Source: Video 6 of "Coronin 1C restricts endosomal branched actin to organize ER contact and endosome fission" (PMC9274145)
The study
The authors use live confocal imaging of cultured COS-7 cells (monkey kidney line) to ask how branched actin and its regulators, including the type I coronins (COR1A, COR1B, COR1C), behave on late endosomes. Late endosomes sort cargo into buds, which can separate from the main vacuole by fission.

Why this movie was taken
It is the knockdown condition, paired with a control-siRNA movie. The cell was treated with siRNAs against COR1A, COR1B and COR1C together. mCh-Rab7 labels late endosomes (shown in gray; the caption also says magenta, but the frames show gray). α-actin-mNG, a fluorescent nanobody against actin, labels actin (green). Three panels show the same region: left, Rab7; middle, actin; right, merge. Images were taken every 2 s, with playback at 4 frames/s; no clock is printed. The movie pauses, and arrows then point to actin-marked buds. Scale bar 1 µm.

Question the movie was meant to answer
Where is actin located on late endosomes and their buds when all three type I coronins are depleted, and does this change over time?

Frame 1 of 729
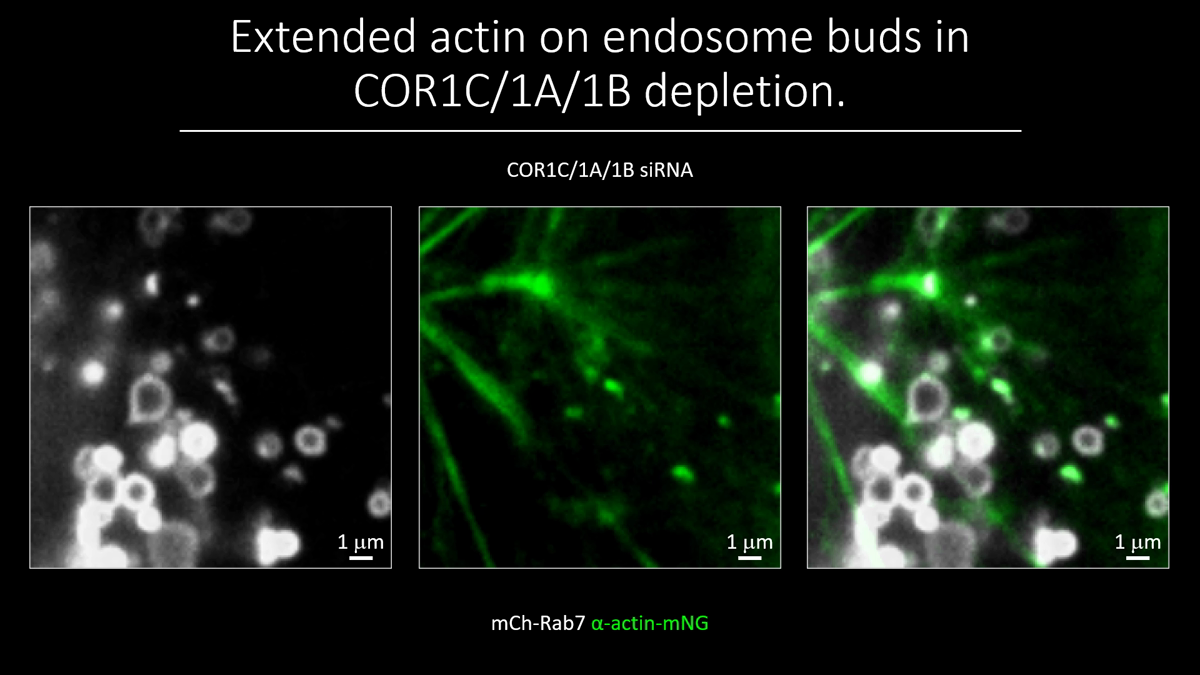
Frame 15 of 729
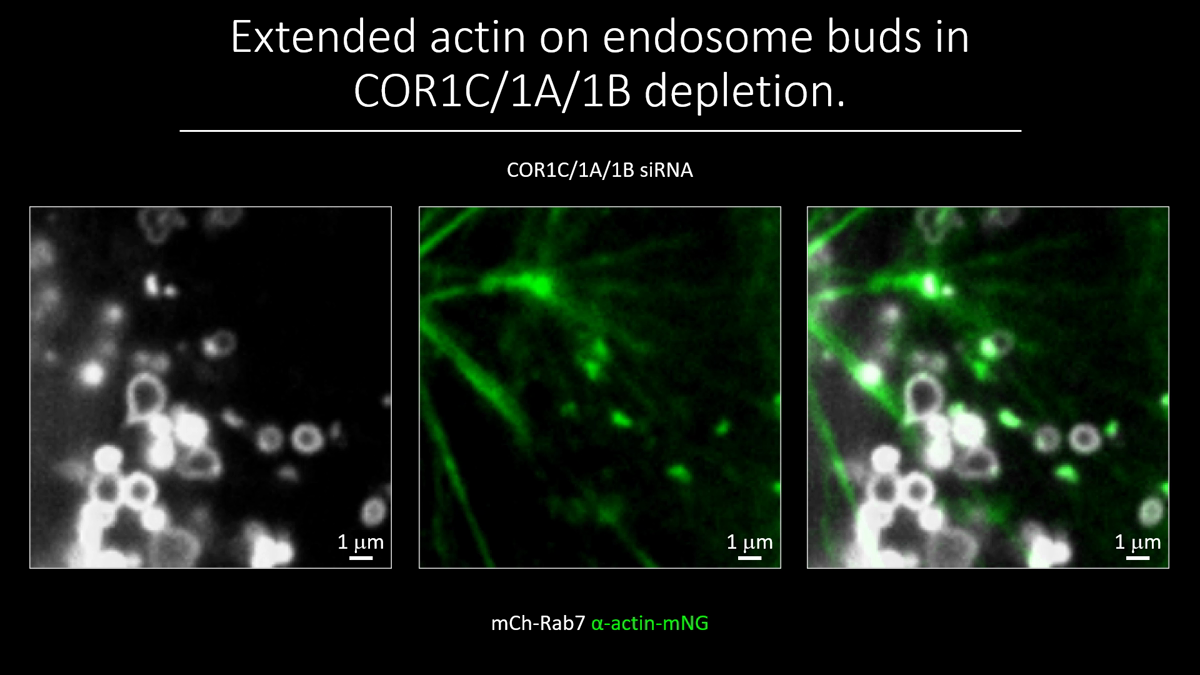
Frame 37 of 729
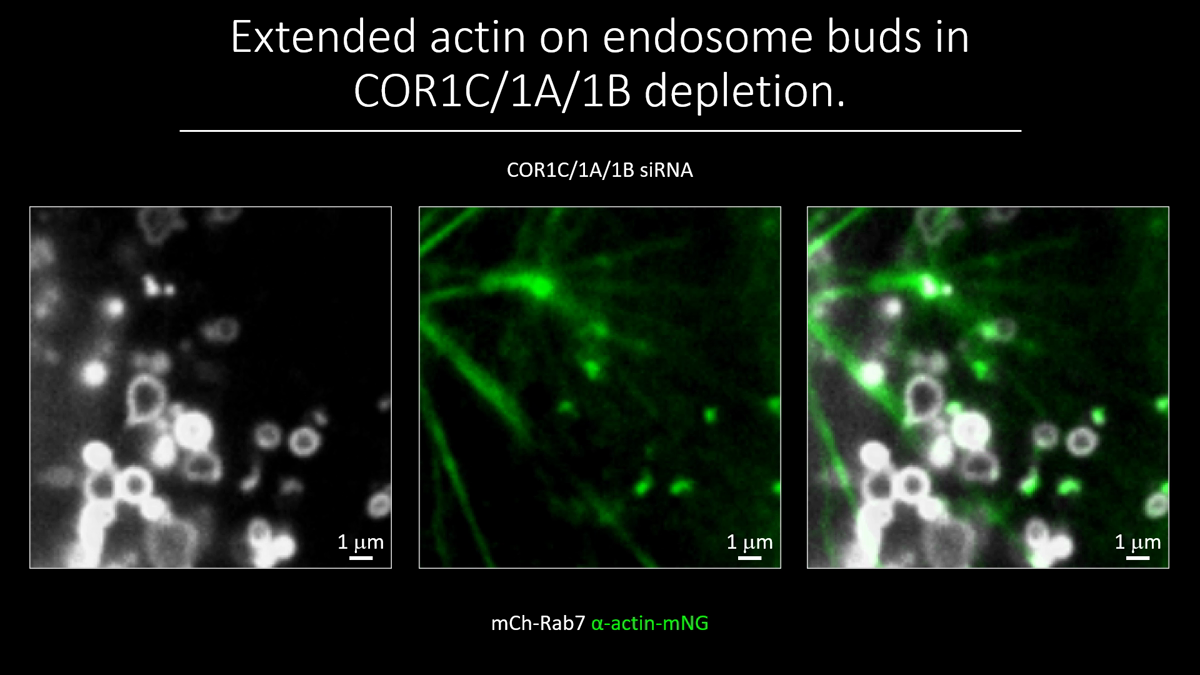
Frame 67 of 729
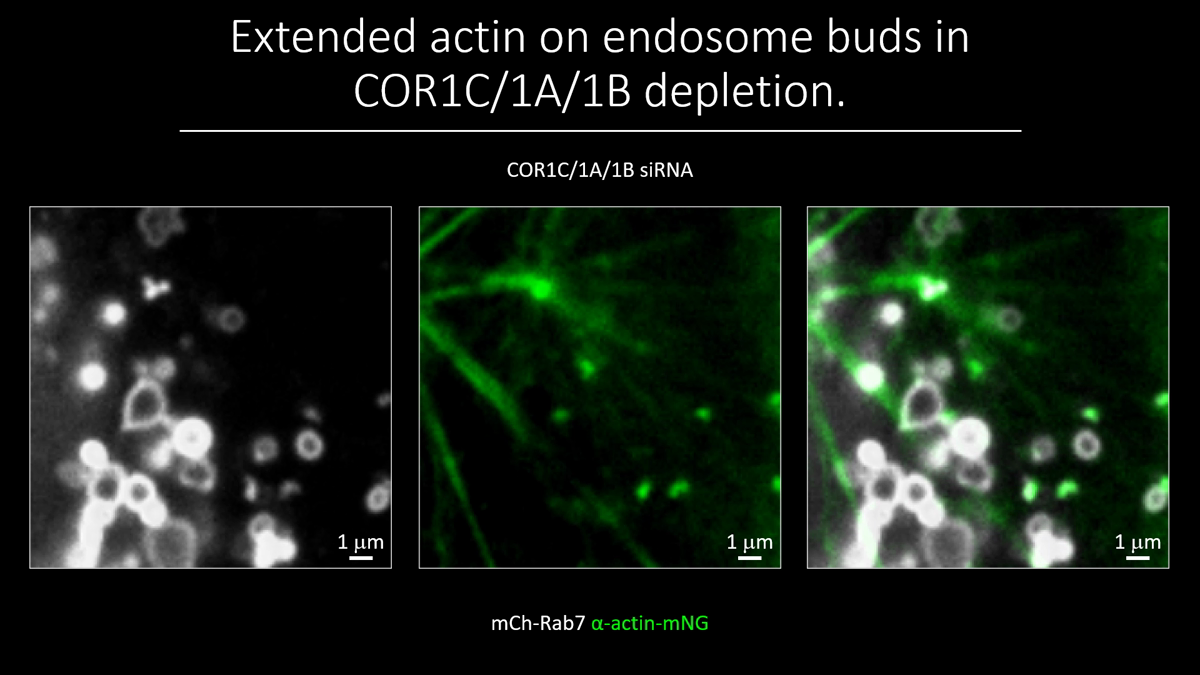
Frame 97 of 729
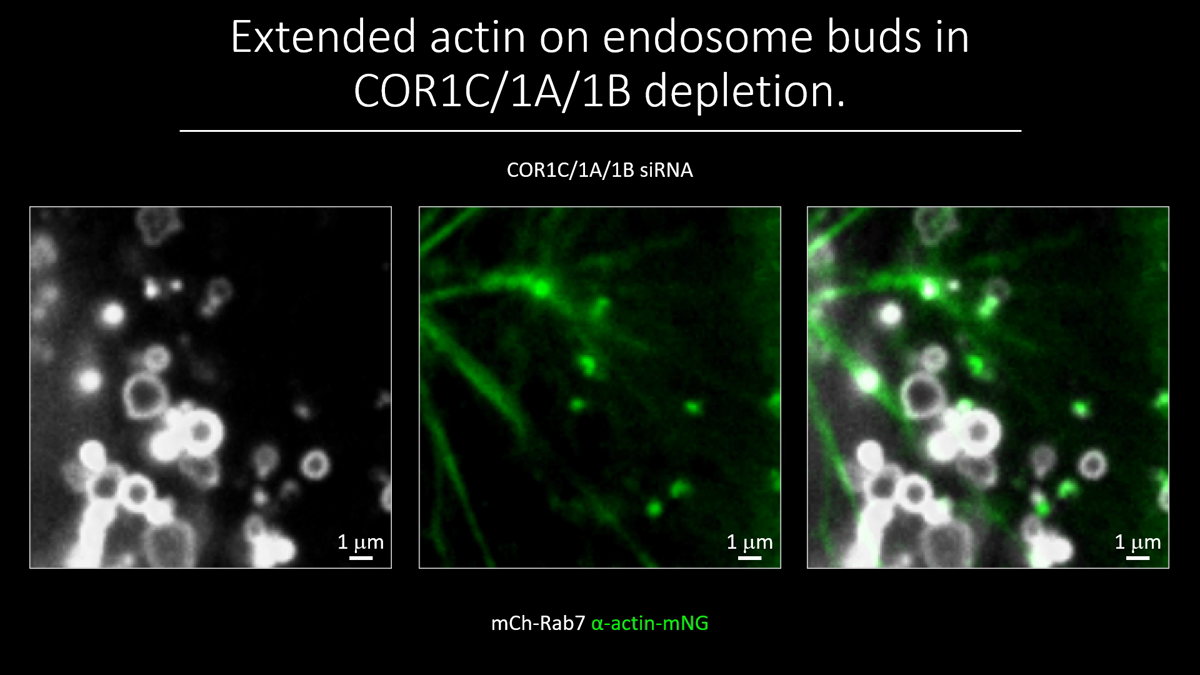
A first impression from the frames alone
An actin-coated carrier keeps its coat during a long run, then seems to attach to a vacuole. Seen: actin travels with the Rab7 structure for about 3 µm, and the structure probably reappears as a coated punctum that lengthens into a rod with a Rab7 link to the brighter endosome by frame 203. Established: actin and coronin are normally discussed at buds before fission. Inference: if this is a released carrier, its coat was not shed after release, and it may dock with or re-fuse to a vacuole. Futile release and recapture would be a different failure from blocked fission. Identity is only probable through the dim stretch near frame 121.

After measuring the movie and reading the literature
Actin-coated endosome body moves, then pauses beside a vacuole
In one coronin-depleted cell, one small late-endosome body wearing an actin coat ran about 5 micrometres; a coated rod that is probably the same body then lay against a round endosome for about 16 seconds and separated from it, but the images cannot show whether the membranes were ever joined.

The question was whether an actin-coated late-endosome carrier keeps its coat while running and then attaches to a vacuole in cells lacking type I coronins. There is one run and one apparent attachment, in one cell. The tests that would settle release, identity and fusion cannot be run on a single-plane movie.

The run is real. With duplicated frames removed, a Rab7 body with a bright actin coat moves 4.9 µm in 10 s past round endosomes that do not share its motion, and its actin stays strong to 18 s. Its birth is not seen. There is almost no Rab7 between it and the two nearest ringed vacuoles at the start, but some weak signal surrounds it (25-48 against a peak of 116-193), so a thin tether remains possible. A second, nearly stationary coated body nearby is cleaner: signal leading from it is 2-5 in all seven images sampled. Coated bodies with no visible link to a vacuole in this plane therefore exist in this cell. Whether they are released buds is unknown.

The runner's later identity is probable only. It fades at 20 s and near 32 s, then brightens sharply at 34 s over a saturated cluster. The resulting spot lengthens into the lower rod, and Rab7 between it and the brighter endosome becomes as bright as the rod. The reader described this correctly.

Attachment is the weak part. Adding mirrored rod and endosome profiles predicts the bridging signal in seven of eight images; only 58 s is clearly above it. By 64 s the rod has left the endosome and joined, at least in projection, a second coated rod, which had itself been linked to different endosomes in turn. I read the link as transient contact or overlap, not re-fusion.

Controls are thin. In one unperturbed fission, the departing bud has no actin enrichment while the neck has it, though that movie came from a different instrument. The paper reports actin on 5% of departing buds and FAM21 on all. In one FAM21 movie the released bud also ends beside another endosome, so later contact is not specific to knockdown.

The paper reports extended actin and reduced fission but, in what I read, does not follow coated bodies after release. Actin on mobile recycling carriers is already described. What remains is a modest lead: count actin-positive departing buds after triple knockdown, with matched imaging, 3D tracking and a luminal mixing assay.

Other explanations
For the RUN: (1) carrier, about 50%. (2) bud or tubule end tethered by a dim tubule, about 25%: for, residual Rab7 25-48 and a vacuole protrusion pointing at it at 26 s; against, near zero toward the two nearest ringed vacuoles at 0-2 s. (3) a coated small endosome that never was a bud, about 25%: birth unseen; nothing here separates this from a carrier.
For IDENTITY of the lower rod: same body about 70%; different body from the bright cluster or another plane about 30% (sudden brightening at 34 s; actin positions otherwise continuous).
For the VACUOLE LINK: (a) contact or projection overlap without continuity, about 70%: overlap model matches in 7 of 8 images, the link opens by 64 s, and the upper rod links first to the brighter endosome (30-34 s), then also the dim one (36-52 s). (b) true docking or fusion, about 15%: bridge as bright as rod; excess at 58 s. (c) always a bud of that endosome, about 15%: authors' arrow marks it as a bud; against, bridge 9/212 at 36 s.
Noise, drift or repeated frames: rejected for the run; one repeated frame affected timing only.

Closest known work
Nearest opened: PMC9274145 (source): same movie and reagents; extended actin and stalled fission; actin on 5% of departing buds without knockdown. Left as new: one coated body followed while moving after knockdown.
PMC8265274 (review, passages opened): states that after detachment F-actin regulates short-distance mobility of tubular carriers and that receptors recycle via F-actin-rich tubular profiles. Same general idea, so actin on a mobile carrier is not new; no coronin loss there.
PMC5927470 (passages opened): WASH/retromer/Arp2/3 actin patches are preferred fusion sites on the Coxiella vacuole; different membrane, infected cells.
Abstract only: PMC11498936 (actin and late-endosome fusion modes), PMC3098849 (actin motile force on endosomes), PMC8047894 (Rhotekin protects endosomal actin).

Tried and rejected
Counting file frames as time points. Treating label 56 s as a new image (it repeats 54 s). Straight-line profiles, which miss bent necks (12). Ring tracking of the brighter endosome after about 96 s (fails). Integrated actin as proof of fusion: touching blobs add the same way. Rab7 bridge as proof of attachment: overlap predicts it in 7 of 8 images (41). Stable attachment: the link opens by 64 s (7). Knockdown-specific later contact: a FAM21 carrier does similarly in 1 unperturbed event (17, 23). One side-punctum sample at 8 s was a misplaced coordinate (peak 2) and is excluded (41). My first draft said fixed views for Fig. 2; the cells were live (20).

